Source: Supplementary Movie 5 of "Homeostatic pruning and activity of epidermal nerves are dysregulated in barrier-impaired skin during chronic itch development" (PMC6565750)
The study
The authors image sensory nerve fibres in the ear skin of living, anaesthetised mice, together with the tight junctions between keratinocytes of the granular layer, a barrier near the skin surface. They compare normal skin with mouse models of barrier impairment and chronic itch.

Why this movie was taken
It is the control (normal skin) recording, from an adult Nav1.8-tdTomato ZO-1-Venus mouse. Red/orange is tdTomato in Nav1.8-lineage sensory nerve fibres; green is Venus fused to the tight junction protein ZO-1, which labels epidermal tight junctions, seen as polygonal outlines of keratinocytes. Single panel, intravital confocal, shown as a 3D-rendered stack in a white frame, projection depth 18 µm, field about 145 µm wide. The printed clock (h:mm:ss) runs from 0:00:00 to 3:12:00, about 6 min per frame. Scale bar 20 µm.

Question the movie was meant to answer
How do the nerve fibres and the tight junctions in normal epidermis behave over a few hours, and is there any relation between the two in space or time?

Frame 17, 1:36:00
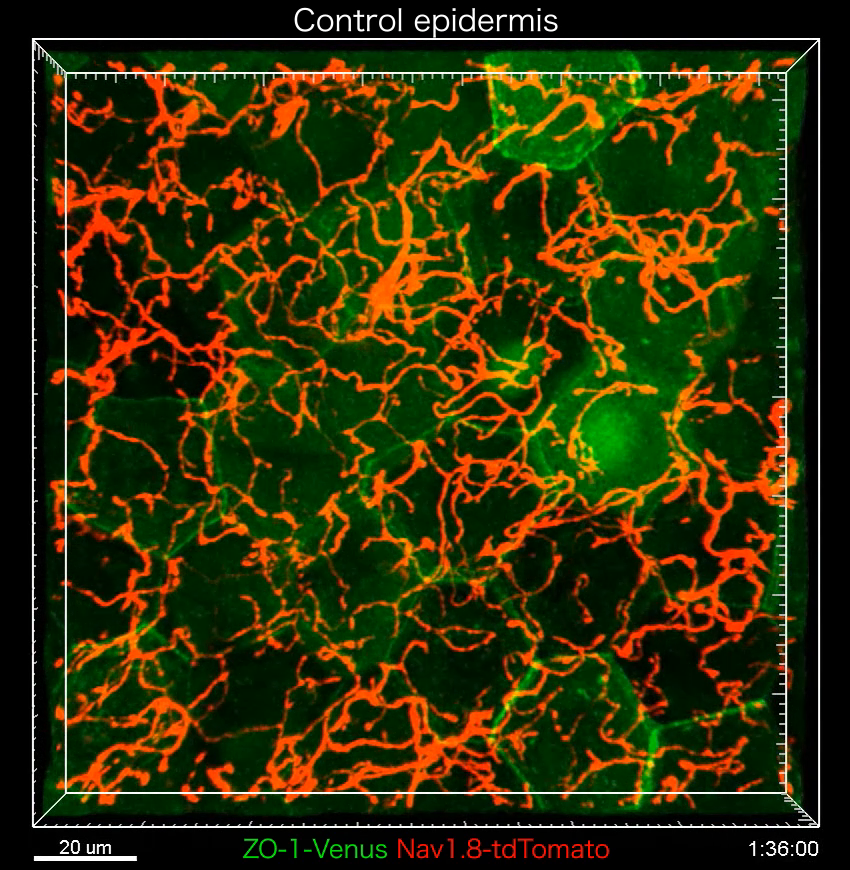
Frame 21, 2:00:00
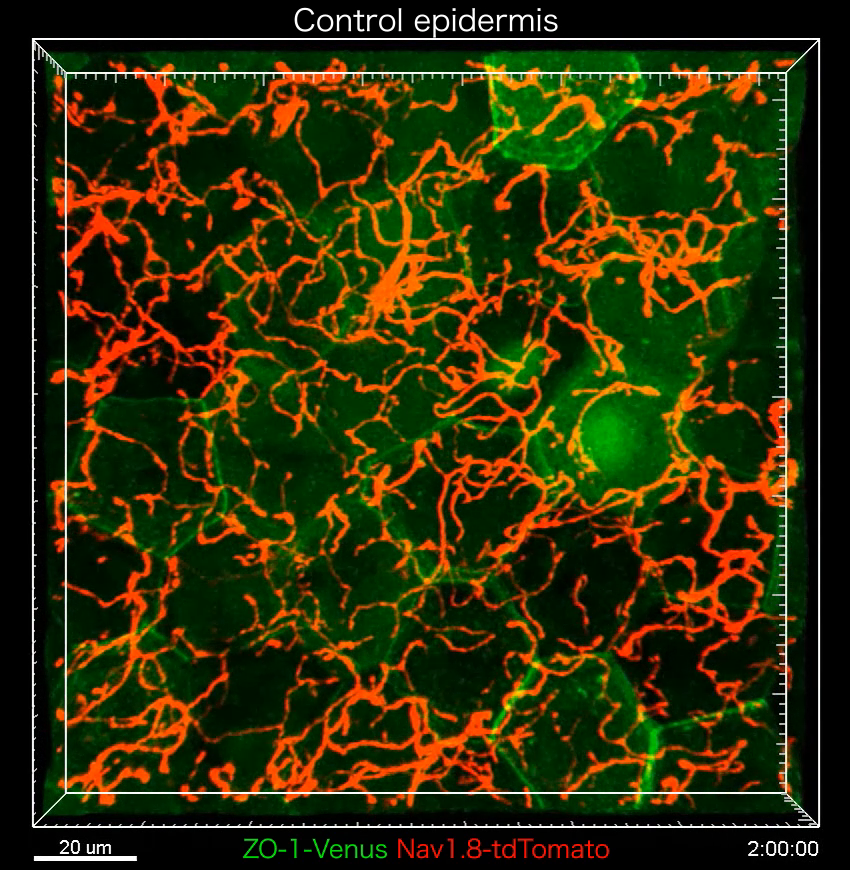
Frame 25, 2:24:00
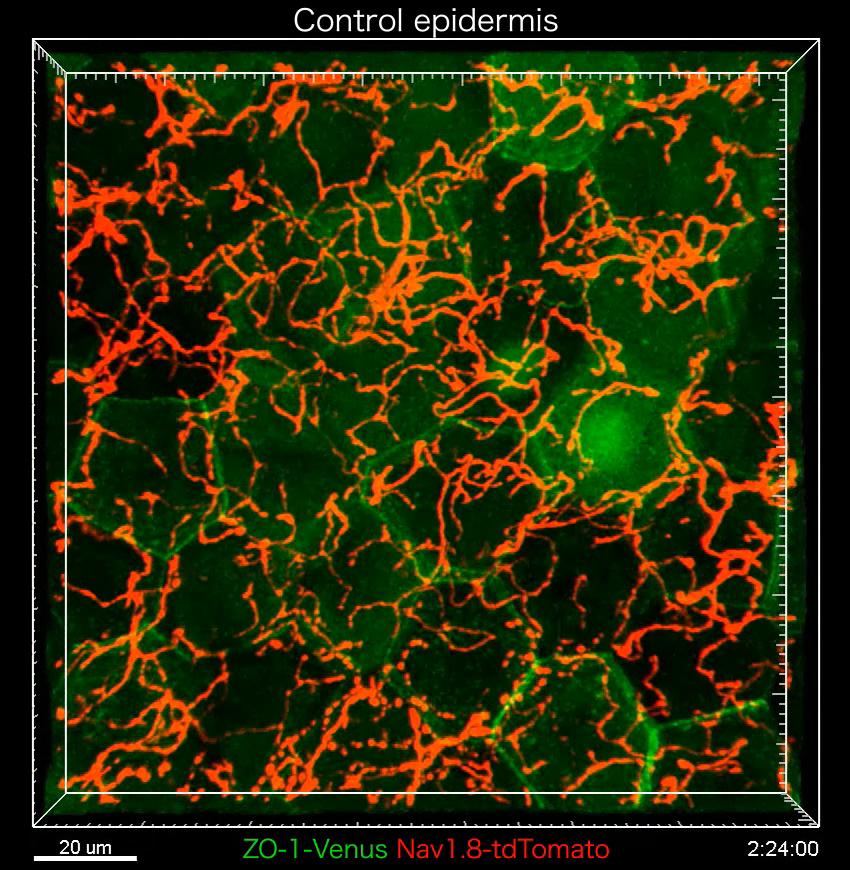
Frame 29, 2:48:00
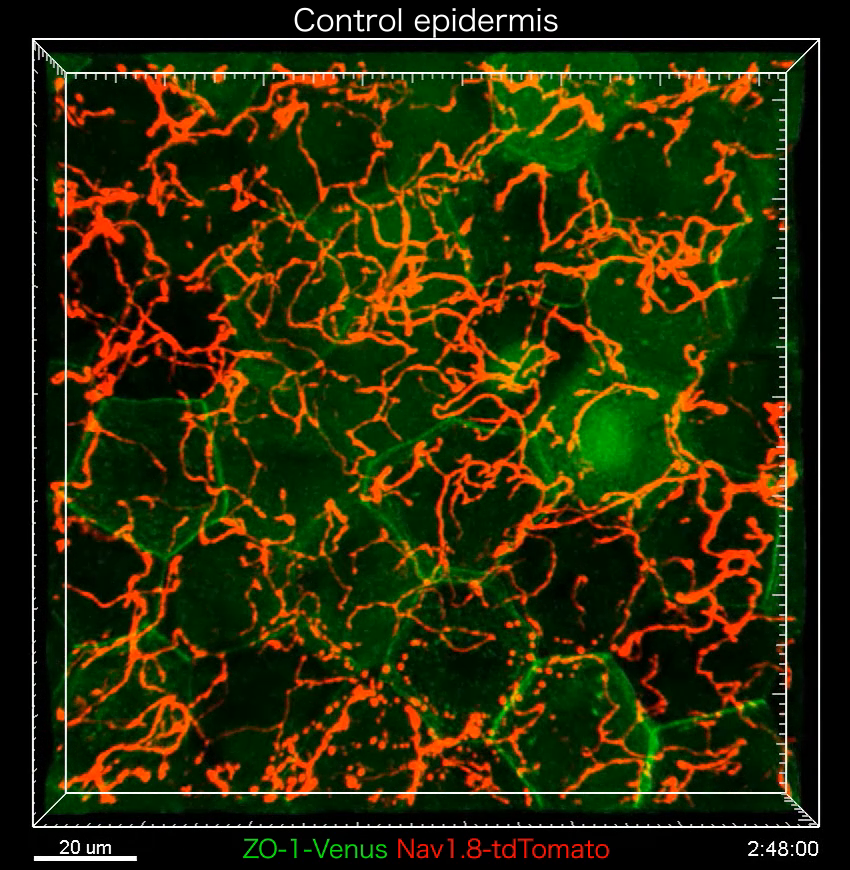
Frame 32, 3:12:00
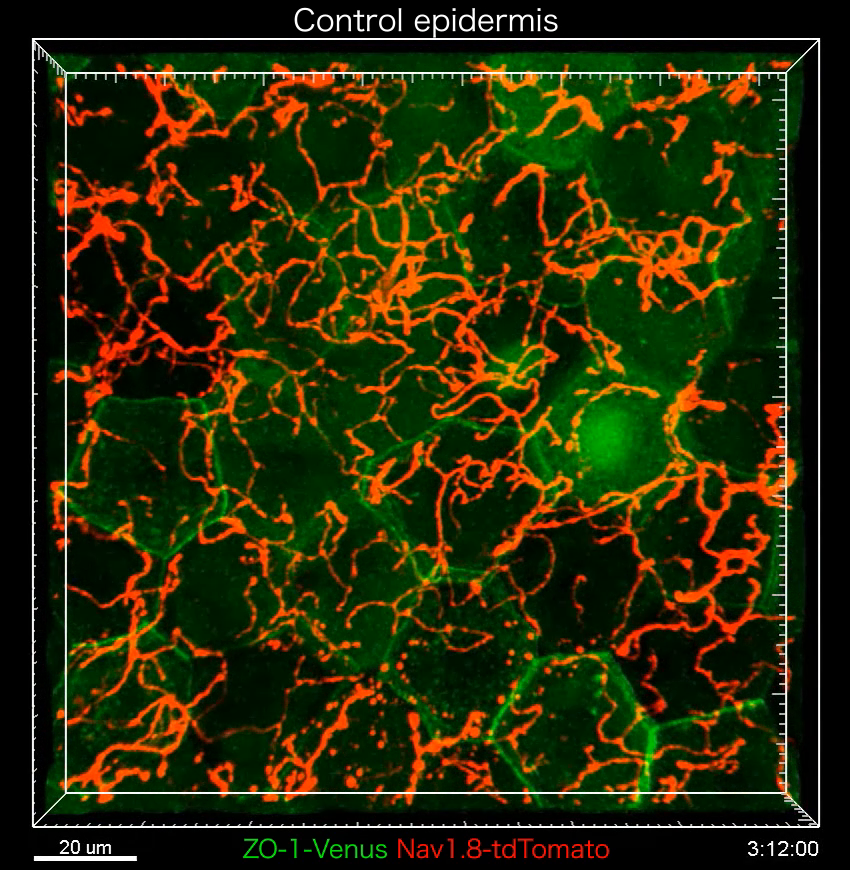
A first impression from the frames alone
Many neighbouring sensory branches turn from smooth to beaded within about one 6-min interval in normal skin. At 2:18 most fibres here are still smooth and only slight beading is visible. At 2:24 many branches over tens of micrometres are rows of separate swellings, while the diffuse-Venus cell, the dim cell and the top of the field keep smooth fibres. Earlier losses in this movie were single tips thinning over 30 to 60 min. Inference: a local trigger, or failure of one parent axon's arbor, converts a whole set of terminals together. An acute, grouped degeneration event in unperturbed epidermis suggests that ordinary turnover may proceed in bursts.

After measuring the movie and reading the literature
Skin nerve branches fragment together in minutes
In one recording of normal mouse ear skin, a patch of fine sensory nerve branches breaks into rows of beads within about 6 to 12 minutes while fibres threaded between them stay whole; this is the "pruning" event the source paper itself draws and explains.

What caused the grouping could not be tested here: branch continuity cannot be traced in a saturated projection, sampling is 6 minutes, and there is no light-dose control. What follows rests on one event in one recording.

The first reader saw something real. At the lower centre of the control field, a network of fine sensory branches is continuous at 2:12, slightly nodular at 2:18 and broken into rows of beads at 2:24. In the authors' own zoom of this recording, Movie 6, round blobs number 3-11 in every frame up to 2:12, then 14 at 2:18 and 35 at 2:24. Three of three branch groups break within these two frames, two at the second step and yellow one frame earlier; three of three usable comparison areas show no step then. Some measures were weaker: the skeleton-loss test found only 32 of 1,936 pixels, the whole-field blob count barely moved, and largest-piece size also fluctuates elsewhere. Drift is at most 0.1 pixel. Nothing reseals in the remaining 48 minutes.

Thick trunks and thin fibres between the beaded ones remain whole. General damage should not spare fibres micrometres away, so selective loss of particular branches is the better reading. Light damage is not excluded.

The source paper already reports it. Fig. 4a is this recording and draws these branches as three prunings, two at a newly forming tight junction and one at a non-junction site. Its text says cut-off pieces fragment immediately, and Supplementary Fig. 4c prints the 138 and 144 minute frames that bracket the main step. Fig. 5 and Movie 12 add that pruning coincides with calcium rises confined to the lost part. So "acute degeneration in unperturbed epidermis" is, in the paper's terms, ordinary pruning.

What remains is the grouping. The junction signal climbed gradually for more than an hour without a jump at the event, yet all three groups failed within about 12 minutes. One arbor, one calcium event, or coincident cuts along one remodelling edge would each fit. The supplementary ZO-1 spot appears when the pink group is already beaded, so its causal order is open.

Turnover "in bursts" is not supported: no independent movie repeats the grouped switch (0 of those opened; Movies 6 and 10 are the same event). Three of three independent movies show smaller fragmentations: Movie 4, Movie 12 and Spade Movie 7, and the two in Movie 12 are about 35 frames apart. Searches found no second paper on this pruning. I score it as already in the source, with one modest open question about timing.

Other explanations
1. Three independent cuts that coincide because one cell edge is remodelling (about 45%; compatible with pruning). For: the sets lie around one cell where the junction was forming; the yellow set leads by a frame; the two prunings in Movie 12 were not synchronous. Against: the pink set is marked as a non-junction site; the junction rose gradually.
2. One axon arbor or one calcium event, so that the three drawn prunings are one (about 35%; compatible with pruning). For: all three within two frames; interwoven fibres spared. Against: separate cut sites in the paper, Movie 12 timing, and no tracing possible.
3. Light damage, ischaemia or a local toxic zone (about 10%). For: repeated 488/561 nm scanning under anaesthesia, late in the movie, no light-dose control found in the passages read. Against: spared fibres within micrometres and a quiet rest of field; similar fragmentation in multiphoton movies.
4. Reversible beading from osmotic or mechanical stress (under 5%). Against: no recovery through 48 min; Movie 6 red area falls from 18,123 to 10,916 px, though part of that is bleaching.
5. Focus, drift or splice artefact (under 2%). Against: a check shifts, local step in a check.

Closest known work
PMC6565750 (source; the only paper opened, read in part): same event, same branches, same frames. What is left as new is only the near-simultaneity of its three drawn prunings, n = 1.
PMC9856751 (not opened, abstract opening only): Drosophila sensory dendrites severed by mechanical tearing during pupal pruning; developmental, parallel for the severing step.
PMC8973397 (not opened, abstract opening only): calcium rise just before fragmentation of cut mouse sensory axons in vitro; parallel for fragmentation, after experimental cutting.
PMC10110399 (not opened, abstract opening only): axon debris cleared in adult zebrafish epidermis after injury; injury-induced.
No second paper on epidermal nerve pruning at tight junctions turned up in checks.

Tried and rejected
A generic blob detector over the whole movie was weak: area count 92 to 110 at frames 24-25, because ordinary varicosities also score. The strict skeleton-loss test missed most gaps, since its filters bridge beads. Component and round-blob counts worked on the visible case. In a check the area chosen as a spared loop is itself fragmentary (7-14 components throughout) and is not a usable control. The same blob counter on Movie 7 and Movie 4 whole fields shows no step, but it does not pick out the visible single-branch events there either, so that is not evidence of absence. Movie 12 as a repeat of synchrony: rejected, since its GCaMP rises start near frames 35-39 for one branch and near frame 70 for the other, in line with fragments at frames 66-72.

